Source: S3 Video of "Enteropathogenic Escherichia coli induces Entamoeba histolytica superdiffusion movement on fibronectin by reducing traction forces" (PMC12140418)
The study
The authors put trophozoites (the invasive form) of the parasite Entamoeba histolytica on arrays of flexible PDMS micropillars, film them live, and test whether prior contact with E. coli affects their motility, their F-actin and the traction force they apply to the substrate.

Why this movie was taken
It is the control, a trophozoite (strain HM-1:IMSS) not exposed to bacteria, on pillars coated with human fibronectin; a companion movie shows a trophozoite incubated with enteropathogenic E. coli O55. It is a single-panel crop from S1 Video. Imaging is bright-field with a 20x objective at 37°C, with no fluorescent marker. The regular array of round objects is the pillars, which a cell can bend; displacement of a pillar from its rest position is used to calculate force. Pillars are 2 µm in diameter, 4 µm centre to centre and 5.3 µm high. One frame every 4 s; printed clock (minutes:seconds) from 00:00 to 03:56. No scale bar; the original recording is 0.144 µm per pixel, and it is not stated whether the crop was rescaled.

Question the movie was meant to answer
How does an unexposed trophozoite move on the fibronectin-coated pillars, and what happens to the pillars it contacts?

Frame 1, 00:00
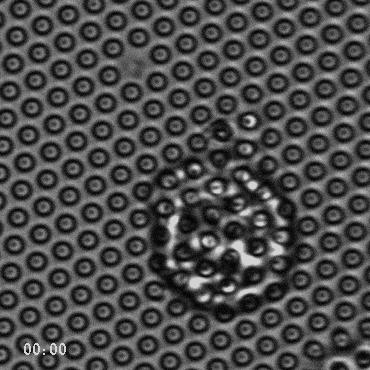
The system is a single *Entamoeba histolytica* trophozoite gripping a bed of flexible, fibronectin-coated posts. This amoeba moves with actin and myosin II. In other work, pressure gradients help fill blebs and pseudopods, and actomyosin in the rear uropod retracts the cell body; on fibronectin-coated glass the cells adhere more strongly, move more slowly, and can become fan-shaped, with weaker pressure gradients and an Arp2/3-dependent front [PMC11302856]. Fibronectin is thought to be bound through a β1-integrin-like receptor linked to F-actin. When the cell pulls, a post bends like a small spring, so its tip displacement reports local force. This unexposed cell sets the baseline for asking whether earlier contact with bacteria changes motility and traction.

At the start the trophozoite is compact, its main body about 20–25 µm across judged by the 4 µm post spacing, and covers a few dozen posts. A thinner, less refractile region reaches a few posts beyond the body toward the gap where a post is missing. It could be an advancing pseudopod or a trailing tail; one frame cannot tell. Posts beneath the cell look irregular and a few seem off-lattice, but the overlying cytoplasm hides most of their rings, so this is not evidence of traction. Distant posts stay regular and provide the rest reference. A refractile object cut off at the field's corner cannot be identified.

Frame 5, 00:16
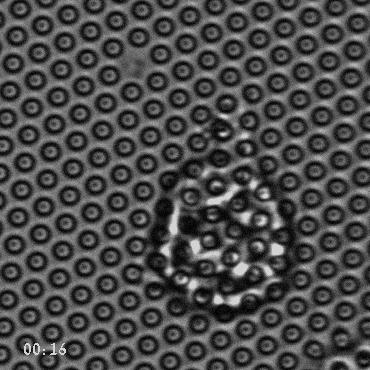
The trophozoite stays anchored and remodels its rim without crawling. Over 16 s its main body keeps nearly all its posts, but its flank facing the missing post slides slightly: two posts on the upper part of that flank are released and regain rings, while two on the lower part are newly covered. Inside, cytoplasm and membrane rearrange from frame to frame, and a large refractile patch breaks into smaller patches between posts. This probably reflects flowing granular endoplasm and local changes in contact or cell height, driven by cortical actomyosin, although bright-field cannot separate these causes.

The thin projection also persists. Its contrast fades around one outer post and appears around the adjacent one nearer the missing post, so its tip is reshaping rather than clearly advancing or retracting. That activity makes an exploratory protrusion plausible, but a tethered tail is not excluded.

The two released posts sit at their rest positions, so they carry no lasting bend. Posts beneath the body are too distorted by cytoplasm for their positions to be read.

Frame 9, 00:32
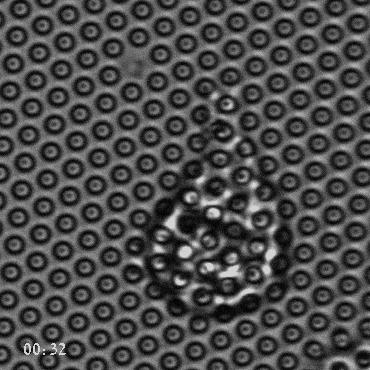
The trophozoite is now extending at two places while its main body stays put, so protrusion has not yet become net crawling. The lower flank on the side of the missing post spreads by about 2–3 µm. Posts that lay at the dark rim now show bright centres within the cell, and the next row outward begins to darken. Most of this happens within a few seconds around 00:24, then holds. The speed fits cytoplasm filling a bleb or broad pseudopod, though no membrane–cortex separation is resolved. The margin just above pulls back from a post, so the flank gains and loses contacts locally.

The thin projection also lengthens by about 2 µm between 00:20 and 00:28, engulfing one more post, and stays there, which favours an exploratory protrusion over a passive tail.

Posts outside the rim stay at their rest positions. The changed contrast over covered posts mainly reports cytoplasm and cell height, not measurable traction.

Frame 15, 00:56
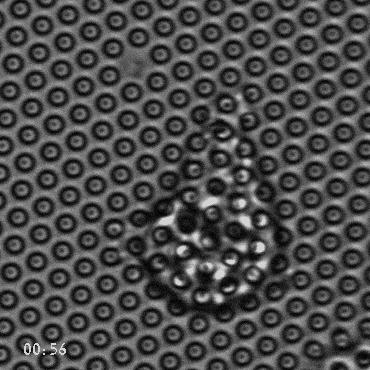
The trophozoite shifts sideways by about 1 µm toward the missing post while keeping its central grip. The mid-flank on that side reaches out by one post row: one rim post darkens by 00:36 and its upper neighbour by 00:44, and a fine process extends 2–4 µm beyond the body by 00:52. Over the same period the opposite flank draws in by about 2 µm. Along it, a continuous refractile band persists until about 00:48, then breaks into small patches by 00:56. Gain on one flank and loss on the other fit contraction redistributing cytoplasm across the body, although flow is not resolved and a change in height could contribute.

The thin projection holds until about 00:48, then partly withdraws or shifts sideways. Its outermost post regains a regular ring, while contrast moves to the flank facing away from the missing post. The earlier extension was therefore temporary; this fits a probing protrusion that fails to establish lasting contacts, but a tethered tail loosening is still possible.

The post released at the tip returns to its rest position, so no lasting bend is left.

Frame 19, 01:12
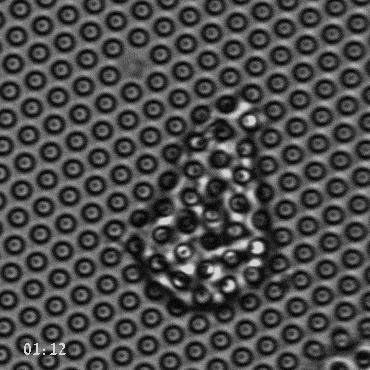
The trophozoite is now pushing cytoplasm into its projection, and its outline is shifting from a compact body with a thin extension to a tapered, elongated cell. The tip refills first: by 01:00 to 01:04, refractile material surrounds an outer post, and by 01:12 the neighbouring post nearer the gap has darkened too. The neck then thickens as posts along its flank toward the missing post darken. Meanwhile, the body flank on the opposite side draws in by about 1 µm, and on the missing-post side the recent outreach partly relaxes: one post covered there regains its ring by 01:00.

Filling at one end while a flank narrows fits actomyosin contraction driving cytoplasm into a pseudopod, though the flow itself is not resolved. The withdrawal noted at 00:56 was therefore brief, and the projection now looks more like a leading pseudopod than a tail. The far end of the body still holds nearly the same posts, so this is early polarisation rather than crawling. No released post shows a lasting bend.

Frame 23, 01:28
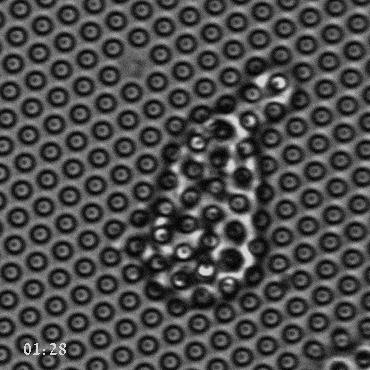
The trophozoite now throws its leading pseudopod forward in one fast burst. The front nearly holds until 01:16, then jumps about 4–5 µm by 01:20 (over 1 µm/s) as a faint extension; by 01:24 it has gained another 1.5–3 µm and refractile cytoplasm has filled its end, which then holds. The pause, burst and stall, and the rounded tip behind a narrower neck, fit pressure-driven blebbing, with an actin cortex probably re-forming to halt expansion. Bright-field cannot exclude actin-led growth. The new tip veers away from the missing post, so the gap does not seem to be attracting it.

The body's lower flank opposite the missing-post side draws in slightly, leaving a former interior post at the dark rim, consistent with contraction supplying the front. A fine process on the other flank stands out around 01:20 and is fading by 01:28, perhaps a filopodium or retraction fibre. Most rear contacts persist, so the cell is stretching more than crawling. Enlarged dark discs around several posts probably reflect cytoplasm or vacuoles and hide the posts' positions.

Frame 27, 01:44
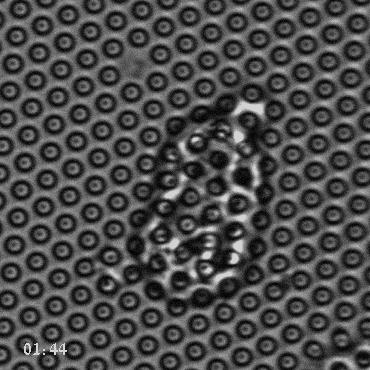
The trophozoite now withdraws the pseudopod it had just thrown out, so the earlier polarisation was not stabilised into crawling. The tip largely holds until 01:32, then draws back about 4.5–5 µm by 01:44 (about 0.4 µm/s), leaving a blunt stub. Fast expansion followed by slower retraction fits a bleb-like protrusion whose rebuilt actomyosin cortex contracts before firm adhesions form, though weak attachment alone could also explain it. The released posts show regular rings at lattice positions, so the retreat leaves no lasting bend.

On the lower flank toward the missing-post side, a thin process reaches one to two posts beyond the body by 01:44, where the fine process had been fading. This new outward reach favours probing over a retraction fibre there. The main body stays in place. Inside its lower part, an enlarged dark disc shrinks and bright crescents appear over posts, probably from cytoplasm or a vacuole shifting rather than traction.

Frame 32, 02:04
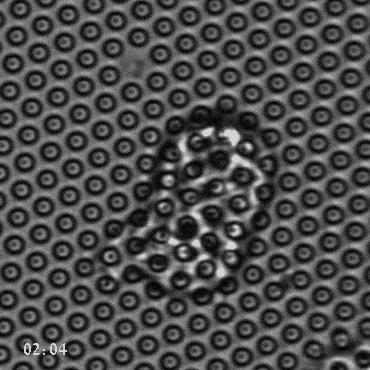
The trophozoite finishes reeling in its failed pseudopod and shifts protrusion to the opposite end, so its polarity is switching rather than settling. The remaining stub shortens by about one more post spacing, mostly by 01:52 to 01:56. The end rounds up, and the posts it releases regain rings at their lattice positions. Then, between 01:56 and 02:00, the lower flank on the missing-post side, just beside the thin process, broadens by about one post spacing. Refractile cytoplasm reaches new posts there and is still present at 02:04, while the adjacent lower margin draws in slightly.

Retraction followed by expansion elsewhere fits cortical contraction redistributing pressure and cytoplasm to a weaker site, although flow between the two ends is not resolved. The thin process may have made the first contacts for this spread. Inside, a dark body consolidates into a disc centred over a post, probably a vacuole or other cytoplasm moving across it. No post stays clearly bent, and most central contacts persist.

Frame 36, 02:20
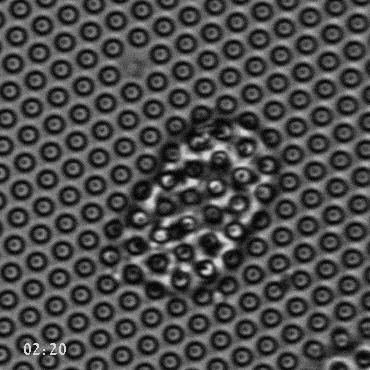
The trophozoite now fills out sideways: its mid-flank facing the missing post swells by about 2 µm, while the end that held the failed pseudopod flattens or draws in further. Between 02:08 and 02:12, a post at the dark flank rim gains a bright centre, and refractile cytoplasm then settles behind a neighbouring rim post. At the old front, a post regains its ring, and by 02:20 the large refractile patch has broken up. The lower flank on the far side also tightens slightly. Cortical contraction probably shifts cytoplasm into the weaker flank, though a change in cell height could contribute.

The spread beside the thin process fluctuates without advancing, so the switch of polarity noted earlier has not become crawling.

The dark disc slides off its post and, by about 02:12, lies stretched between that post and its neighbour. The uncovered post sits near its lattice position, which supports a deformable vacuole or other moving cytoplasm rather than bending. No clear sustained bending appears elsewhere.

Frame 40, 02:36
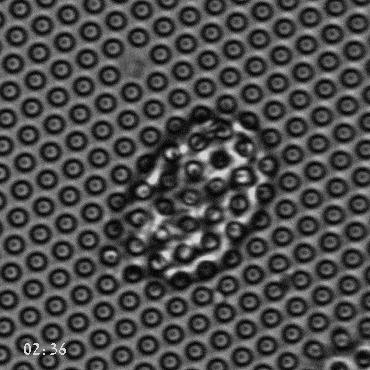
The trophozoite now moves a little as a whole: it advances on the flank facing the missing post and withdraws at its lower end, the first clear coupling of the two, and its body shifts by about 1 µm. The mid-to-upper flank goes first. From about 02:28, two former rim posts gain bright centres and the next posts outward darken, so the margin gains roughly 2 µm. The lower end then draws in by a similar distance, mostly between 02:32 and 02:36. Three posts along the lower and far-side rim regain rings at their lattice positions, and a refractile band forms inside the new rim.

Protrusion followed by rear release is the order expected of an amoeboid step, probably with cortical contraction moving cytoplasm toward the flank. One small step does not yet establish persistent crawling, and the spread beside the thin process has not become the front.

Inside, dark bodies stretch between posts and disperse by 02:36, while another post nearer the upper end darkens. This again fits mobile vacuoles or cytoplasm. The released contacts leave no lasting bend.

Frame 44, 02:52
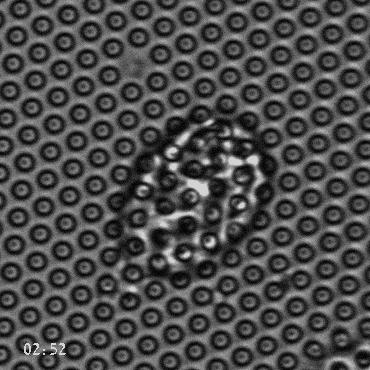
The trophozoite keeps releasing its lower end without gaining much ground at the front, so the step begun at 02:36 stalls. The spread beside the thin process withdraws by up to about one post spacing: between 02:40 and 02:48, two posts there lose their dark or bright-centred look and regain rings near their lattice positions. By 02:52 the refractile band inside the lower rim has also broken up, probably because the edge thins or draws in. Meanwhile, new bright spots appear about 3 µm beyond the withdrawing corner by 02:48, around a post whose ring had been undisturbed at 02:36. This fits a fine process reaching out more than a retraction fibre left behind.

The flank facing the missing post largely holds, with a refractile band forming inside its upper rim. This fits cortical contraction gathering cytoplasm into the body, though its flow is not resolved.

The dark body near the upper end stretches and disperses, while another forms in the lower body by 02:40 and persists; both are probably vacuoles or shifting cytoplasm. No released post shows sustained bending.

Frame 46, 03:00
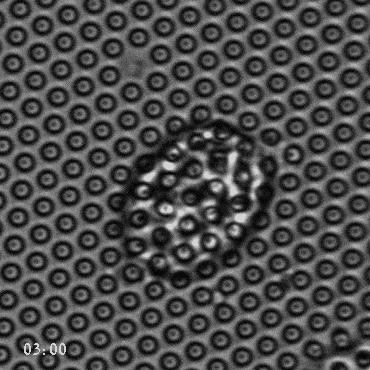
The trophozoite now contracts at both ends and becomes more compact, losing ground at the margin it had gained in its small step. The upper rim facing the missing post draws in by part of a post spacing: two dark rim posts regain rings, one mainly by 03:00, and the refractile band behind them breaks up between 02:56 and 03:00. At the lower corner, the bright spots beyond the body fade by 02:56, as expected if retraction fibres or small probes were withdrawn. Cortical tension probably gathers the cell in, though edge thinning could contribute.

By 03:00 the flank away from the missing post may be starting a new probe: one post just outside it darkens and the next gains a bright centre. This is seen in only one frame.

Inside, dark bodies and refractile patches rearrange around the posts, while the dark body in the lower part persists. Most underlying posts look more ring-like and near their lattice positions, and the released ones show no residual bend, again arguing against large, sustained traction.

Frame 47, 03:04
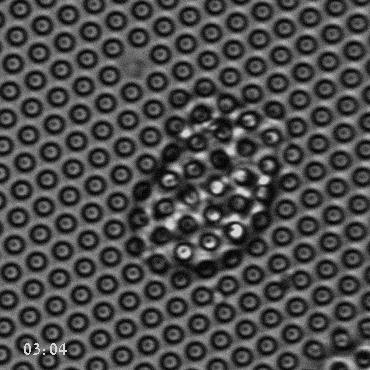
The trophozoite breaks out of its compact state and shifts toward its upper end, away from the flank facing the missing post, in its largest single move so far: the body moves about 3 µm in one 4 s interval. The smooth dark margin at that end gives way to a fainter, thinner front about 3 µm farther out (roughly 0.7 µm/s). Posts that were outside now have bright crescents or darkened rings, with refractile cytoplasm between them. The probe suspected at 03:00 is partly borne out: its nearer post is now in this advancing zone, but the farther one has returned to a near-normal ring.

Over the same interval, the flank toward the missing post and the lower corner draw in by a similar distance and free five posts. The area gained and the area lost are nearly equal, about 70 µm² each, so the footprint is relocated rather than enlarged. That fits cortical contraction driving cytoplasm into a broad bleb or pseudopod, though neither their order nor the flow is resolved.

Released posts regain rings at their lattice positions, so no lasting bend is evident. One such shift is not yet sustained crawling.

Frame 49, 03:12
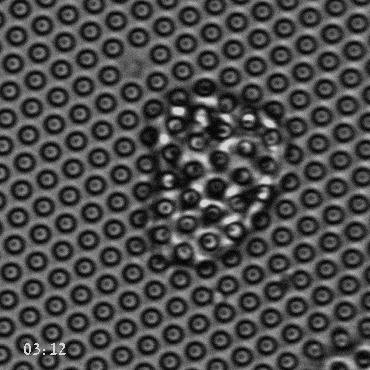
The trophozoite now consolidates the front it opened at 03:04 and widens it toward the missing post, so the upper end has become its leading side for the moment. By 03:08, bright refractile cytoplasm packs the spaces between posts there, and the corner nearest the gap has gained about one post spacing (3–4 µm). By 03:12, a post beside that corner has turned dark at the new rim, and the front largely holds.

The lower flank on the missing-post side meanwhile draws in, its dark rim posts regaining rings progressively from 03:08 to 03:12. The lowest margin and the lower part of the far flank also give back a little, each clearing a rim post. Filling of a faint front followed by release around the rear fits contraction driving cytoplasm into a new pseudopod, though the flow itself is not resolved. This is a small shift of the whole body, more coherent than the earlier failed pseudopod, but still only one step.

The released posts return near lattice positions. A dark body stretching between posts near the far flank is probably a vacuole or cytoplasm, not bending.

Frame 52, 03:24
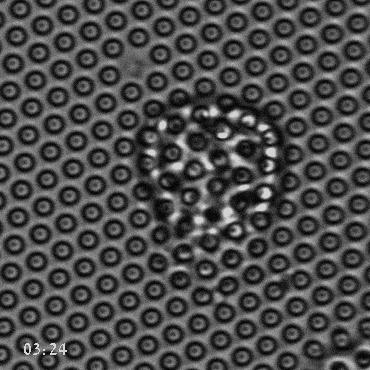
The trophozoite gathers its thick cytoplasm toward the upper end and rounds up, but it does not let go of its lower end: a thin sheet stays there and begins to spread. The lower cytoplasm thins by 03:20, and by 03:24 the refractile body margin lies one to two post spacings higher. Meanwhile, faint contrast and bright crescents reach new posts below and on the far side of the old lower rim, two of which had clear rings at 03:12. Growth onto fresh posts makes a low new protrusion more likely than a tail or retraction fibres.

The flank facing the missing post also widens slightly: a dark rim post gains a bright centre by 03:20, and its neighbour follows by 03:24. Contraction of the lower body probably drives cytoplasm upward and into that flank, although the flow is not resolved.

The upper front does not advance further. Its outermost posts regain rings, and bright patches line up inside the rim, probably because the rounded cell is thicker and steeper at its edge. The body has therefore shifted without a persistent leading pseudopod, and its thin and thick parts now move in opposite directions.

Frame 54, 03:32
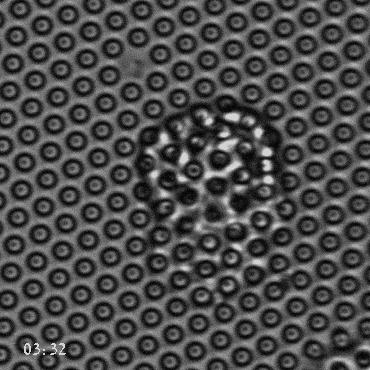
The trophozoite now appears to reverse direction: the thin sheet at the lower end keeps spreading while the corner nearest the missing post pulls back. By 03:28, bright crescents strengthen around posts beyond the refractile body and a post farther out darkens. By 03:32, this faint zone reaches about one more post outward and widens toward the far flank.

Meanwhile, two dark rim posts on the gap-facing corner regain rings near their lattice positions. The lower body loses its bright patches, so its edge grades into the sheet, probably as cytoplasm thins and spreads. Contraction at the old front may feed this spread, although local actin-driven growth is equally possible.

The sheet is thin enough to leave post rings readable, which gives a rare look at covered posts. Three of them seem to shift by about 0.1–0.15 µm, mainly away from the body. A cell pulling inward would move them the other way, and refraction at the sheet could mimic so small a shift, so traction is neither shown nor excluded. Several lower-body posts turn into dark discs, fitting shifting cytoplasm or vacuoles.

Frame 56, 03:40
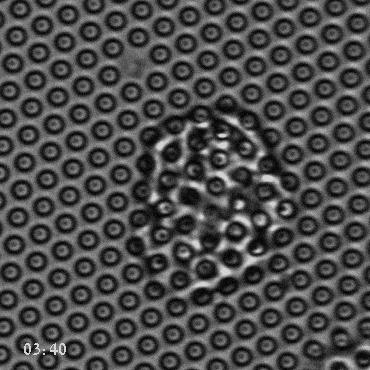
The trophozoite now fills the thin sheet at its lower end with cytoplasm while drawing in its upper end, so the reversal suspected at 03:32 becomes a real transfer of the body and the earlier "low protrusion" reading holds. The sheet's outer edge advances little. By 03:36 it has sharpened into a bright band backed by darkened rim posts, and by 03:40 strong cytoplasmic contrast reaches that rim. The lower flank on the missing-post side also widens by about one post spacing.

The upper end responds later: its bright patches persist at 03:36, then largely break up by 03:40 as the margin draws in by up to one post spacing and former rim posts regain rings. This order fits a thin pseudopod spreading first, then rear contraction driving cytoplasm into it, though the flow is not resolved and flattening could contribute.

Dark material shifts around central posts, probably vacuoles or cytoplasm. The released posts sit near their lattice positions, with no clear lasting bend.

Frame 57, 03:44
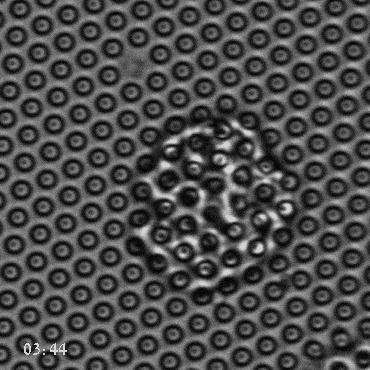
The trophozoite keeps unloading its old upper front while its new lower end mostly holds, so the transfer begun at 03:40 continues mainly as rear withdrawal. The upper margin draws in by part of a post spacing: several darkened rim posts there, including one at the corner facing the missing post, regain clearer rings, and a refractile band forms just inside the new edge. At the lower end, most rim posts stay dark, but the sharp bright band behind them breaks up without further advance, perhaps as cytoplasm fills in and the edge slope softens. Its corner on the missing-post side already draws in slightly and frees a post. Rear contraction is therefore not matched by new protrusion there. On the flank away from the missing post, one dark rim post gains a bright centre, suggesting local cytoplasmic filling, so far in one frame only.

Diffuse dark material near the centre condenses into an elongated body between posts, and the post it uncovers regains its ring, again fitting a deformable vacuole or moving cytoplasm. Released posts sit near their lattice positions, with no clear lasting bend.

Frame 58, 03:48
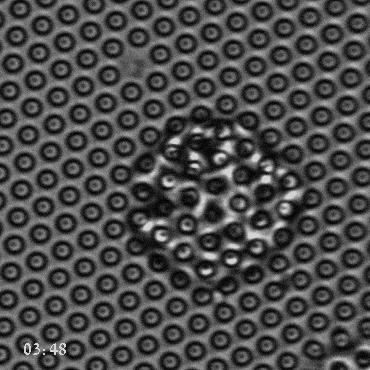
The trophozoite now spreads sideways while its lower end gives back a little ground, so the transfer begun at 03:40 has stalled instead of becoming directed crawling. On the flank away from the missing post, the filling suspected at 03:44 persists: the bright-centred post remains, its upper neighbour gains a bright centre, and refractile cytoplasm reaches the next post outward, a gain of up to one post spacing. The opposite mid-flank also fills around a former rim post.

The lower margin probably draws in by part of a spacing. Its outermost post looks more ring-like, posts just inside darken, and bright crescents form farther inward. Cortical contraction there may push cytoplasm into both flanks, though flattening could also widen the cell.

The upper margin largely holds, but its refractile band breaks into patches as dark material stretches between posts beneath it. The elongated central dark body rounds up over a post, again like a vacuole or moving cytoplasm. No post shows clear lasting bending.

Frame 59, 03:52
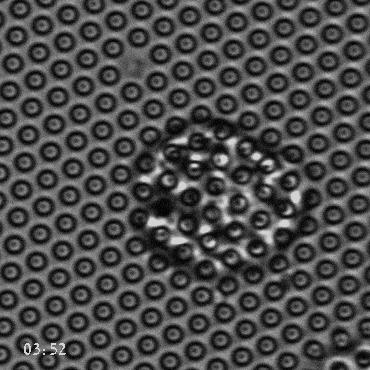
The trophozoite now contracts from its lower end and pushes farther out on the flank away from the missing post, so the front it filled at 03:40 has failed to become a lasting leading edge. The lower margin draws in by about 2 µm within 4 s. Posts along the old rim regain rings, posts just inside become the dark rim, and the bright crescents there fade or move inward. The upper edge also tightens: its refractile patches break up, and a post there darkens.

On the flank away from the missing post, the gain noted at 03:48 grows by another 1–2 µm, as a refractile patch sharpens and the next posts outward darken. The opposite flank draws its refractile material slightly inward. Area lost below and gained on that flank fits cortical contraction shifting cytoplasm sideways, though flow is not resolved.

The central dark body leaves its post, whose ring returns near its lattice position, while another darkens near the gap-facing flank. Both fit mobile vacuoles or cytoplasm. The released posts show no residual bend, so any load they carried was elastic and has been dropped.

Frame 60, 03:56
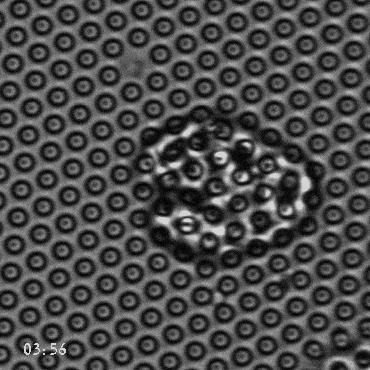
The trophozoite keeps contracting from its lower end and now expands toward its upper end and the upper part of the flank away from the missing post, reversing the transfer of 03:40 in another small, coupled step of about 1.5 µm. Outer posts along the old lower rim regain rings, five of them in 4 s, while the row just inside darkens into a smoother margin, a retreat of up to one post spacing. At the upper edge, including the corner facing the missing post, ring-like posts darken and refractile cytoplasm forms a band behind them. Rear contraction probably drives this filling, though the flow is not resolved.

The dark body on the gap-facing side leaves its post and spreads toward a neighbour, fitting a mobile vacuole or cytoplasm.

Over the four minutes, this unexposed cell has repeatedly protruded, retracted and switched direction, and its body ends only 4–5 µm from where it began. Posts beyond its rim stay within about 0.05 µm of rest, and released posts return just as closely. Posts under the thick cytoplasm cannot be read, so traction is not absent, only unresolved.

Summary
An *Entamoeba histolytica* trophozoite moves with an actin–myosin cortex. In other work, it explores first by blebbing in near-random directions, then grows a pseudopod and retracts its rear; on fibronectin it adheres more strongly and moves more slowly, and fan-shaped cells rely less on pressure gradients [PMC11302856]. This cell first probed while shifting sideways by about 1 µm (00:00–00:56). It then filled a tapered pseudopod that jumped 4–5 µm at 01:16–01:20, reached 6–8 µm by 01:24, stalled, and was reeled in by 01:56. Later protrusions opened at the flank facing the missing post (02:08–02:36), the upper end (03:04–03:12), the lower end as a thin sheet (03:20–03:40) and the flank away from the missing post (03:48–03:56). The largest single move, about 3 µm in 4 s at 03:04, exchanged nearly equal areas of footprint. Because direction kept changing, the steps largely cancelled: between 00:00 and 03:56 the body shifted only 4–5 µm, just over one post spacing. Cortical contraction probably redistributed the cytoplasm, but neither actin nor flow was resolved.

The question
The movie answers the motility half fairly clearly for this one cell. The unexposed trophozoite is active but not persistent: it protrudes, retracts and switches direction while staying in much the same neighbourhood. Compare 00:00, 01:28 (failed pseudopod), 03:32 (reversal) and 03:56.

It answers the pillar half only partly. Posts more than about 1 µm outside the cell stay within roughly 0.05 µm of rest, and posts released after being covered return to within about 0.03 µm, as at the old pseudopod site by 02:52, so no lasting bend is seen. Posts at the rim or under the thin sheet (03:28–03:36) seem to shift by 0.1–0.2 µm, mostly outward; refraction at the cell edge could mimic this, and it is not the inward shift expected of pulling. Under the thick cytoplasm, posts darken, brighten or lose their rings and cannot be located, so bending there cannot be excluded. The movie alone cannot show any effect of bacteria.

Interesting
1. Enlarged dark discs centre on posts, then stretch and move between them (01:28, 02:04–02:20, 03:44–03:56). They could be vacuoles squeezed between posts, or membrane wrapping post tips in phagocytosis-like cups. I am confident they move, unsure what they are. Fluid-phase dextran plus a membrane dye, imaged confocally, would distinguish these.

2. Protrusion seems to come in two forms: a fast, narrow burst (01:16–01:24, over 1 µm/s at its peak) and a broad thin sheet that spreads while the thick body still moves the other way, and fills later (03:20–03:40). This could mean bleb-driven and actin-led modes in one cell; the fan-shaped front seen on fibronectin in other work needs Arp2/3 [PMC11302856]. Confidence is moderate for the difference, low for the mechanism. Live F-actin and membrane reporters, with myosin II or Arp2/3 inhibition, would test it.

3. A small mark lies between posts below the body once the cell withdraws from it, from about 02:04 onward, and stays there (02:20, 02:52, 03:56). It may be shed membrane or an adhesive remnant, but the cell covered that place from the start, so it could equally be older debris; confidence is low. Filming the posts before cells arrive, surface labelling, or electron microscopy of vacated posts would decide.

